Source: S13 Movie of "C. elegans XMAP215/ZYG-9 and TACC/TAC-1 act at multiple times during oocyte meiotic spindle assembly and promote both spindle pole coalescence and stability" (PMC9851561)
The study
The authors film oocytes inside whole, immobilised C. elegans worms and use fast-acting temperature-sensitive alleles of zyg-9 (XMAP215) and tac-1 (TACC), regulators of microtubule stability, to test when these proteins are needed during meiotic spindle assembly, which occurs without centrosomes. Temperature is switched quickly during imaging.

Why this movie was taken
It is a control oocyte, without the temperature-sensitive mutations, for comparison with mutants given the same shift from 15°C to 26°C during meiosis I spindle assembly. GFP::ASPM-1 (cyan) marks spindle pole material; mCherry::H2B (magenta) marks chromosomes. The orange sphere is an added marker for the temperature upshift, not a cell structure. Single panel, Imaris 3D view of spinning disk confocal stacks (1 µm steps, 20 µm in total), one stack every 10 s, 67 frames (about 11 min), from nuclear envelope breakdown to the onset of spindle shortening. No clock is printed. Scale bar 1 µm.

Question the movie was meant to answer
How do the amount and arrangement of the pole marker around the chromosomes change over time in a control oocyte, and does anything change after the temperature upshift?

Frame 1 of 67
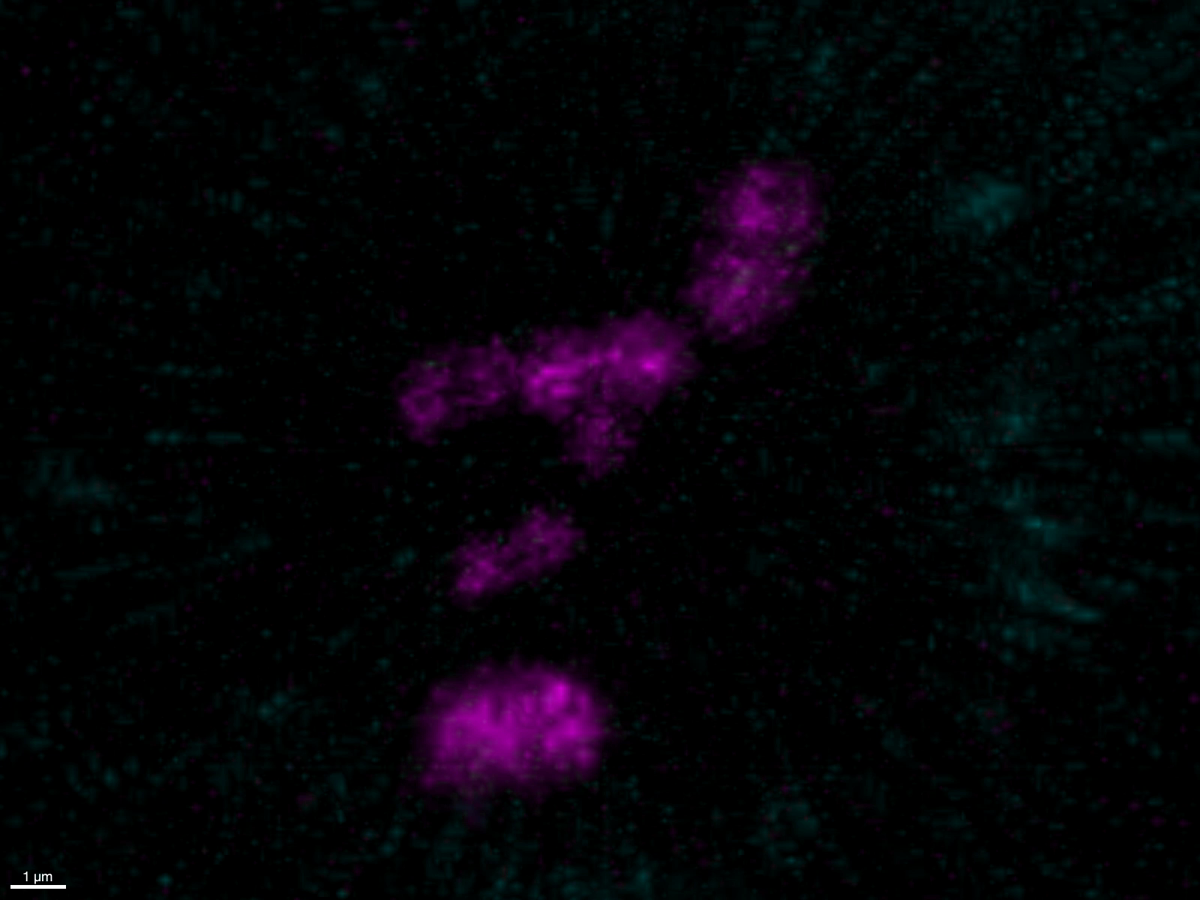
The oocyte is about to build a meiotic spindle without centrosomes, and this control shows how that proceeds when ZYG-9 and TAC-1 are normal. A C. elegans oocyte enters meiosis I with six bivalents, each a pair of homologs held together by a crossover. From other work, microtubules appear around the chromosomes once the nuclear envelope breaks down, first as a cage-like network. Motors and minus-end proteins, including ASPM-1, then gather microtubule ends into several small foci that coalesce into two poles. ZYG-9 and TAC-1 regulate microtubule stability during this process. The shift to 26°C tests whether heat alone disturbs assembly, so that mutant defects can be assigned to loss of the proteins.

The oocyte is now at the very start, still before the upshift, as no marker sphere is present. H2B shows compact bivalents, some with two lobes, spread over about 11 µm and not aligned; several overlap in this view, so I cannot count all six. ASPM-1 is weak and forms no foci on or between the chromosomes. Its faint, patchy signal lies mostly outside a dark zone around them, which is probably the nuclear space from which cytoplasmic ASPM-1 is still largely excluded. Pole assembly has therefore not visibly begun.

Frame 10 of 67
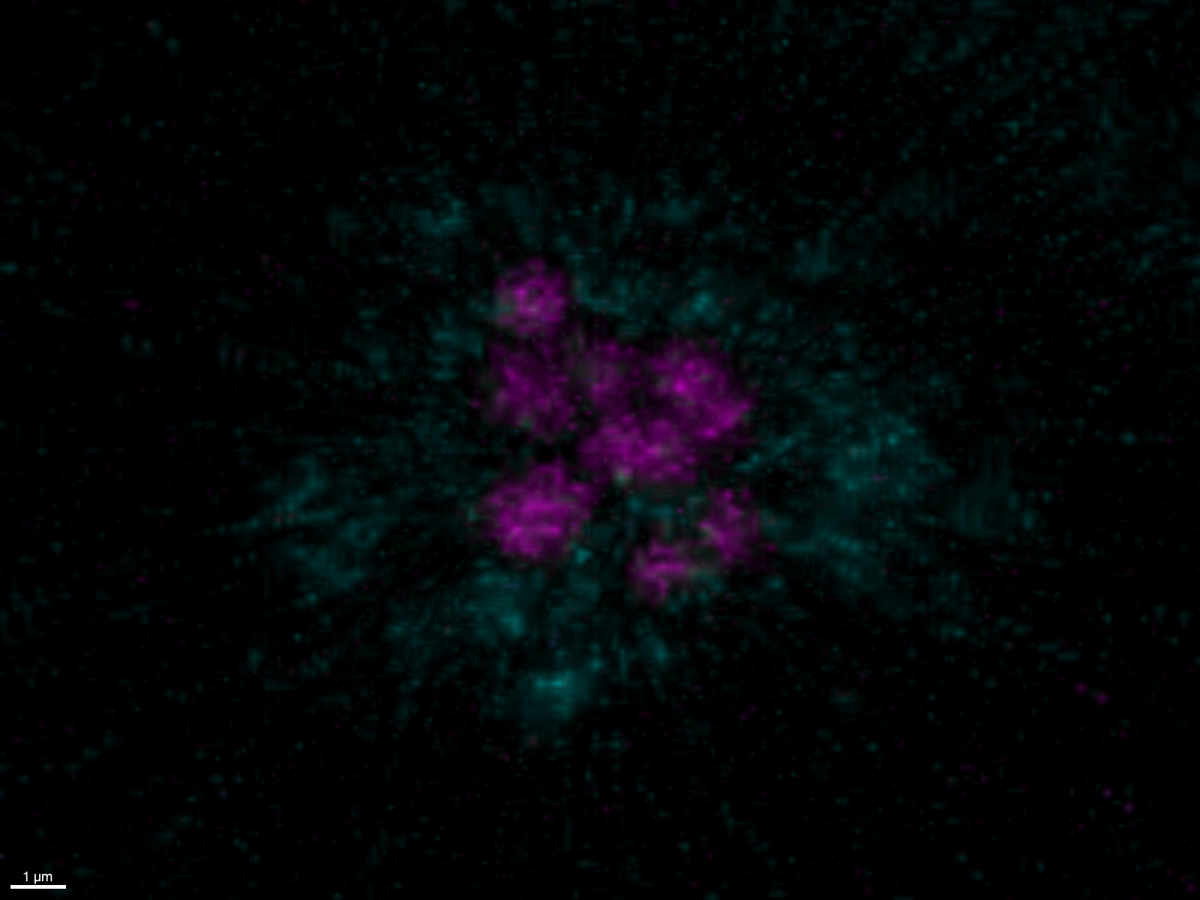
The oocyte draws its bivalents together first and surrounds them with ASPM-1 second, so the two steps are separate. The H2B-marked chromosomes shrink from an 11 µm spread to about 6 µm within the first 50 s, most abruptly in the first 10 s, and stay near 6 µm afterwards. They are not yet aligned on a plate. Because this contraction is over before any ASPM-1 shell is seen, collapse of the nuclear space is a likelier cause than the later pole-forming network, although early microtubules are unlabelled and rotation of the whole group could add to the abrupt step.

Within 10 to 30 s, faint ASPM-1 between the bivalents matches the level outside them, which supports the earlier reading that the dark zone was nuclear space, now opened by envelope breakdown. From about 60 s, ASPM-1 builds into a ragged, patchy shell around the chromosomes. In other work, ASPM-1 at this cage stage lies along the whole length of the microtubule bundles, before it is restricted to foci (PMC7328010), so the shell probably marks bundles rather than minus ends alone.

A few patches are brighter, but none is a stable focus and no two-pole axis exists. The upshift marker is still absent, so this is assembly at 15°C.

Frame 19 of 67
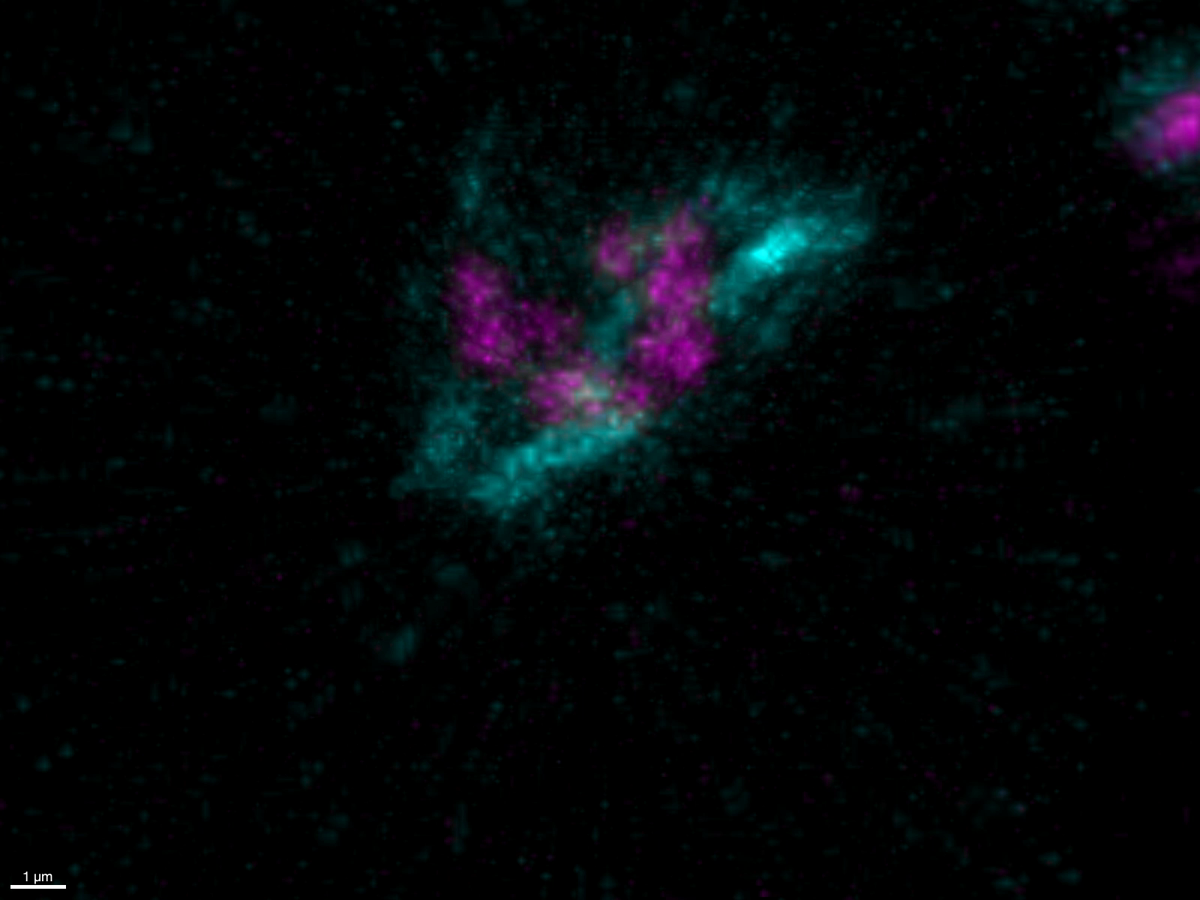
The oocyte is now building foci of pole material within its diffuse shell, the step that gives an acentrosomal spindle its poles. Within about 30 s, ASPM-1 concentrates on opposite sides of the bivalents, and by about 140 s it forms at least three patches. Two of these then brighten most. ASPM-1 around the chromosomes rises about twofold before any focus is saturated, and the haze between foci does not steadily thin; its drop at the very end comes with a dimmer chromosome signal too. Fresh recruitment therefore probably contributes, alongside any gathering of existing material. In other work, ASPM-1 first coats whole bundles and then becomes restricted to foci (PMC7328010), and dynein is needed to focus minus ends into poles (PMC8963883), probably the processes here.

The two brightest accumulations are now elongated and about 5 µm apart, with weaker ASPM-1 still along other sides and between chromosomes. The spindle is therefore still multipolar. The bivalents stay clustered but not aligned, and their changed arrangement may partly reflect rotation of the whole assembly.

The upshift marker is still absent, so these foci formed at 15°C.

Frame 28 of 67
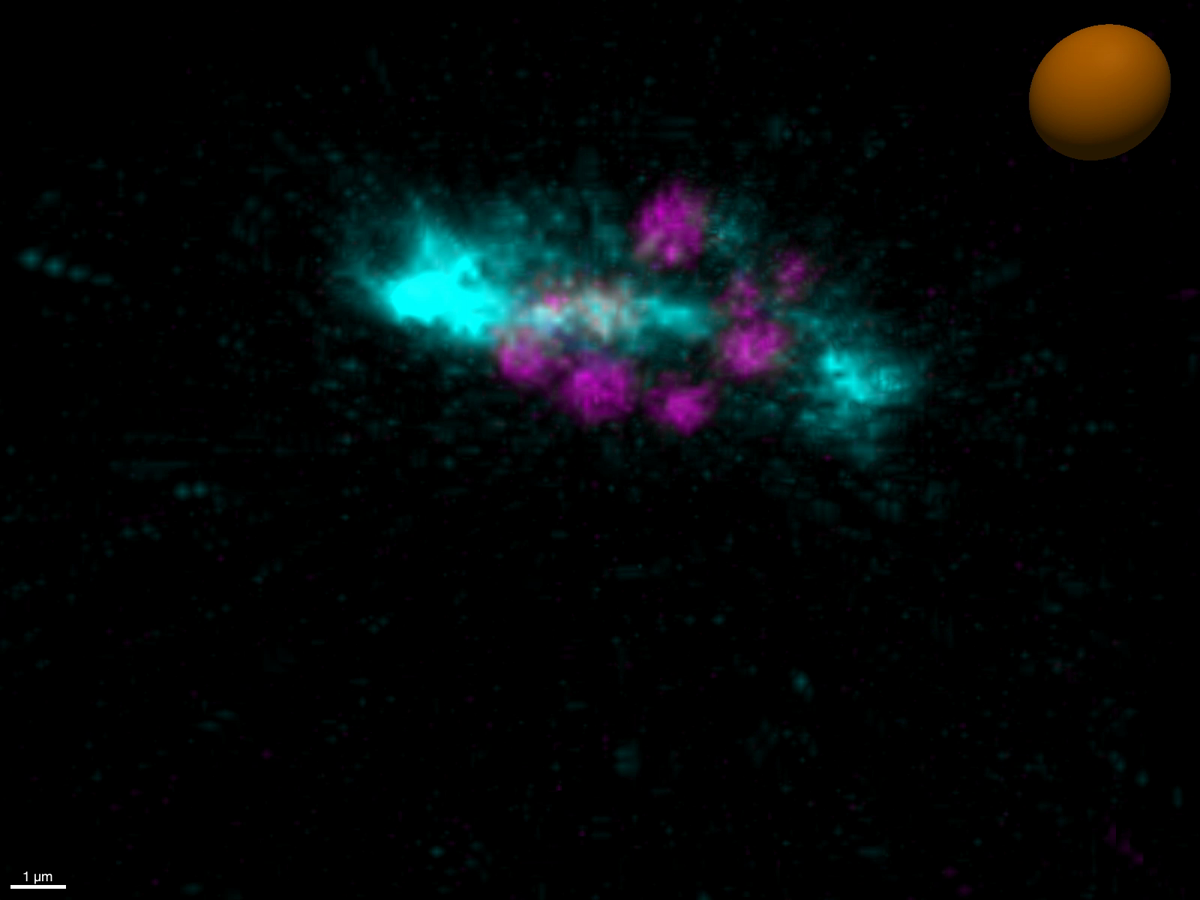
The oocyte resolves its multipolar array into a roughly bipolar spindle, and does so after the upshift, whose marker first appears 20 s into this interval. By about 220 to 250 s, ASPM-1 forms four foci: three pointed arms around the chromosomes and a bright one among the bivalents. The central focus is at first almost as strong as the brightest arm, so this is a real extra accumulation rather than leftover haze. One arm condenses into a compact bright pole, the central focus stretches into a strand running to that pole, and the arm beside the upper bivalent shortens and is lost as a separate focus. Microtubule ends are probably being drawn together, with extra poles merging into the main ones; rotation could hide a pole, and fresh ASPM-1 recruitment may add to the brightening.

The two main poles now lie about 7 µm apart, and one is much larger and brighter. ASPM-1 still runs between the chromosomes, so coalescence is incomplete. The bivalents are better separated but strung along the spindle, not aligned: poles are forming before congression finishes. In this control, 26°C has not visibly blocked pole assembly, although any effect on its speed cannot be judged here.

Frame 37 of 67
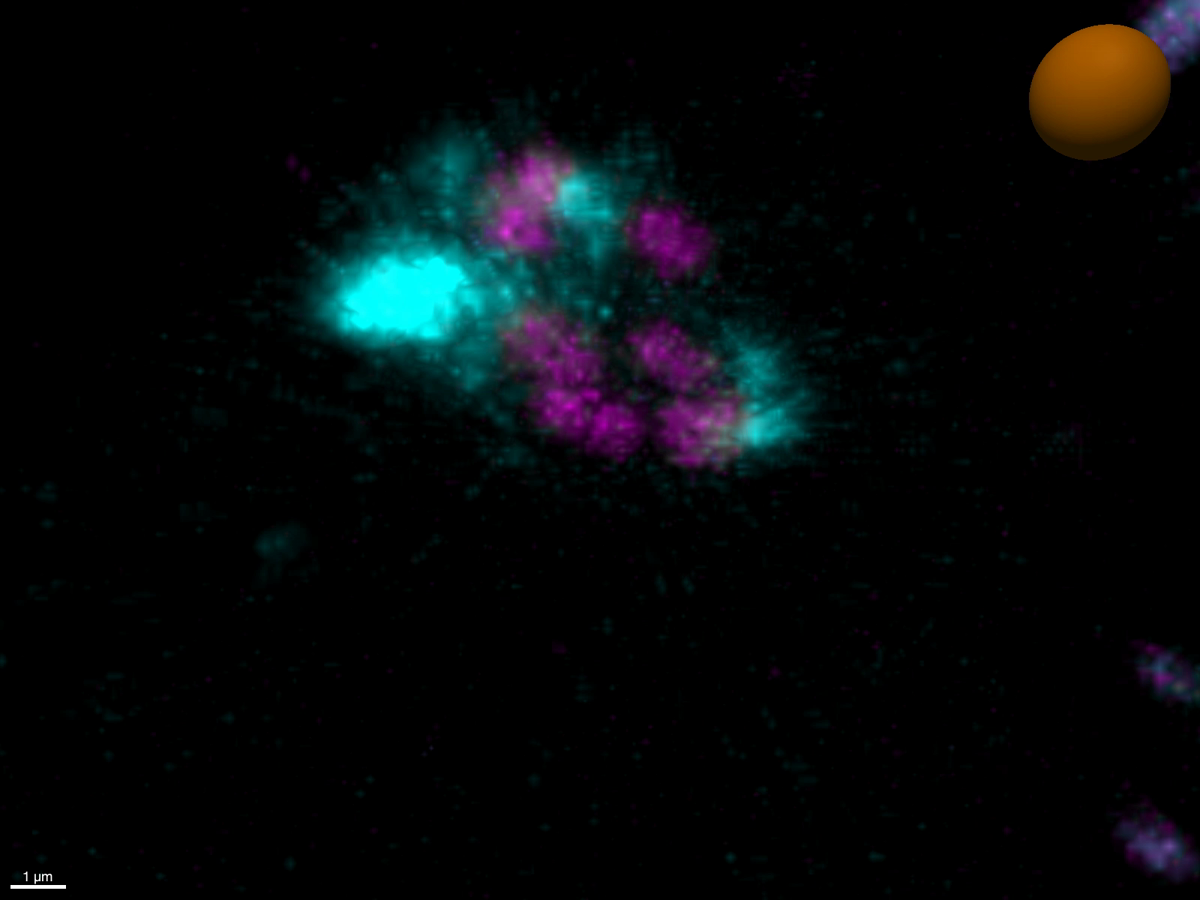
The oocyte is clearing pole material from among its bivalents and concentrating much of it at one dominant pole, roughly 160 s after the upshift. Within about 30 s, the ASPM-1 strand running between the chromosomes joins the larger pole or fades, and that pole then becomes compact. This fits minus ends being pulled poleward, probably by dynein-dependent clustering. The smaller pole spreads out and then tightens again beside the bivalents, still much weaker, with the poles about 6–7 µm apart.

A minor ASPM-1 focus appears beside the upper bivalents in the last 20 s or so, so bipolarity is not yet secure. The bivalents now sit around a central gap between the poles, some clearly two-lobed, but have not formed a plate.

Small compact bodies carrying both signals enter the field edge. They may be sperm nuclei, which would suggest ovulation movements are turning the spindle and partly altering this view. Heat still has not dispersed the poles.

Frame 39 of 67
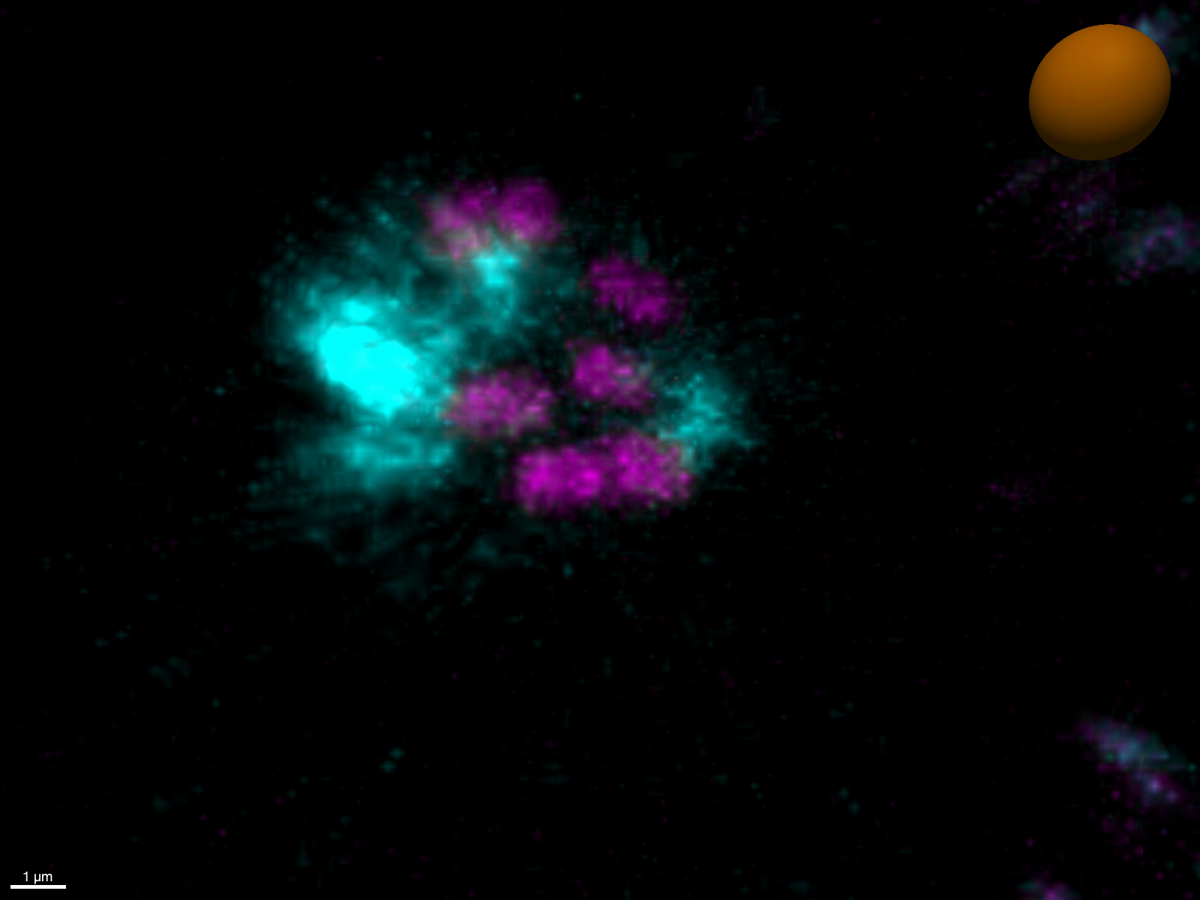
The oocyte keeps its dominant pole, but pole organisation loosens around it: over 20 s the bright ASPM-1 core persists while a broader, weaker halo spreads from it, mostly to the side next to the lower bivalents. This could be minus ends not yet bundled into the core, or pole material turned into view, since the whole spindle shifts by about 1 µm and the possible sperm nuclei also move and smear. The minor focus beside the upper bivalent persists and now extends inward as a short strand toward the spindle interior. It therefore looks like a real extra focus not yet absorbed. The opposite pole becomes more diffuse and stays much weaker, about 6 µm from the dominant one.

The bivalents are better resolved, and I can now tentatively count six, still in a loose ring without a plate. About 3 min after the upshift, bipolarity remains uneven, but two changing frames are too few to attribute this loosening to heat.

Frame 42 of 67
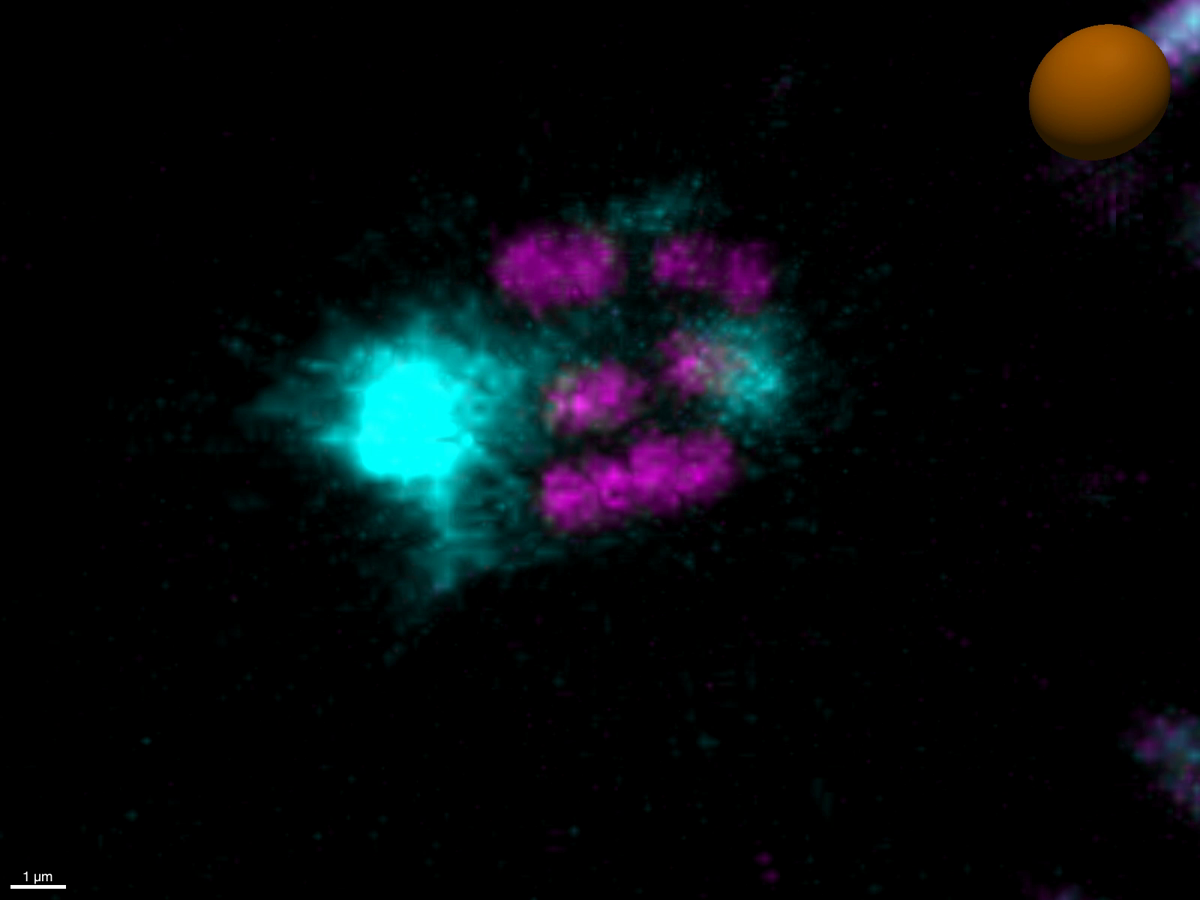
The oocyte absorbs the extra focus into its dominant pole, so the loosening seen just before was a passing stage of coalescence rather than lasting heat damage. Within 10 s, the ASPM-1 focus beside the upper bivalent is linked to the dominant pole by a broad band. By 20 s it is no longer separate and the pole has a two-lobed core, which rounds into one large mass by 30 s. Minus ends are probably being drawn together along shared microtubules by dynein, although turning of the spindle could also change the core's shape.

Clustering remains unfinished: a tapering ASPM-1 arm projects from the dominant pole past the lower bivalents, and a faint new patch lies outside the upper ones. The opposite pole tightens beside a bivalent but stays far weaker, about 6 µm away. The bivalents now form three rough rows, two per row along the pole-to-pole axis, so they have not congressed to a plate. About 3.5 min after the upshift, pole coalescence clearly still works at 26°C.

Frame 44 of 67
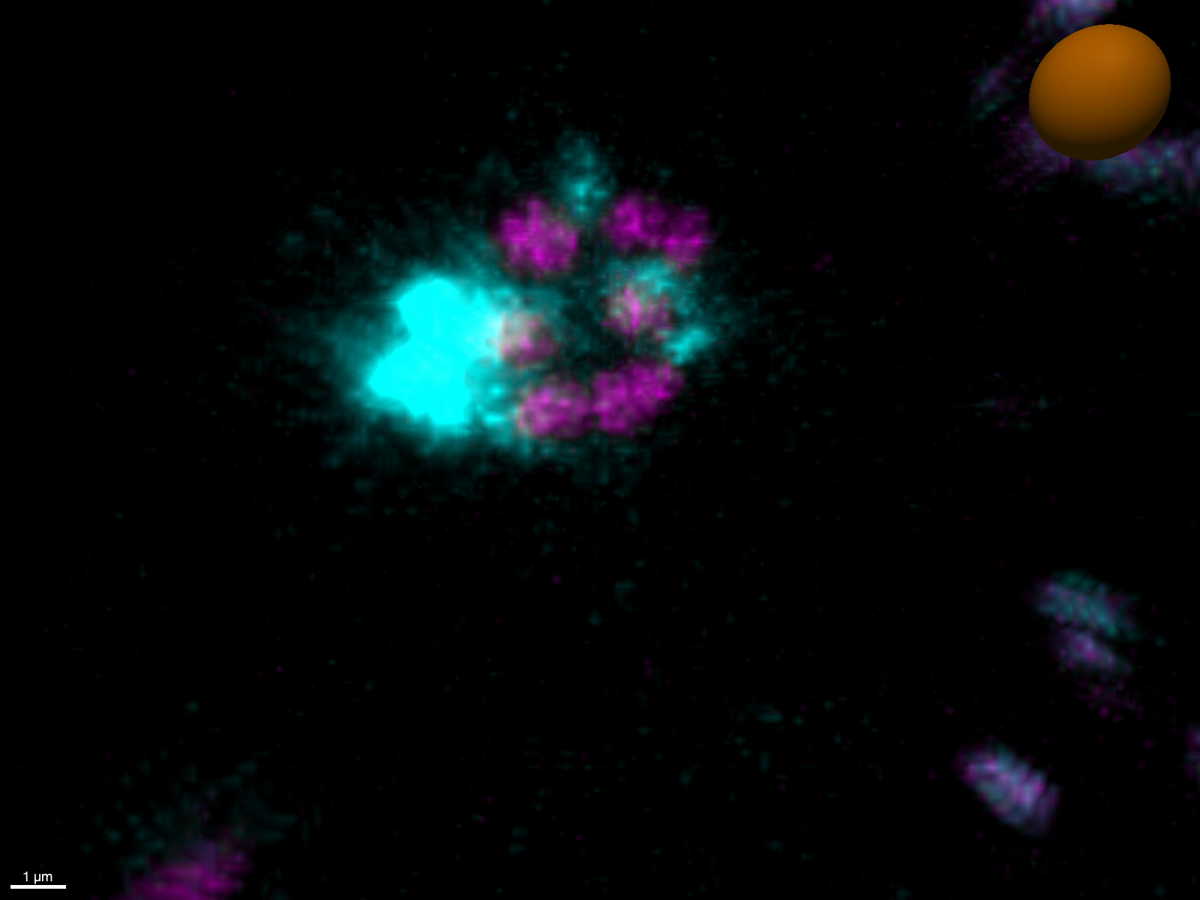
The oocyte is still remodelling its dominant pole, which now looks like two joined masses, so the earlier "one large mass" may have been two lobes lined up in the view. Within 10 s, ASPM-1 spreads from the core along the side facing the bivalents, while the arm past the lower bivalents shortens. By 20 s the side region is as bright as the core and the arm is gone as a separate projection. Its minus ends were probably drawn into the pole, although turning could also hide it.

Turning is likely: several bivalents look shorter and rounder, and pole separation drops from about 6 to 4.5 µm together with them. I would not call this spindle shortening. More of the possible sperm nuclei also appear, consistent with ovulation movement.

The opposite pole breaks into two weak patches, and the outer ASPM-1 patch gathers between the upper bivalents. Nearly 4 min after the upshift, bipolarity remains unequal, with no plate.

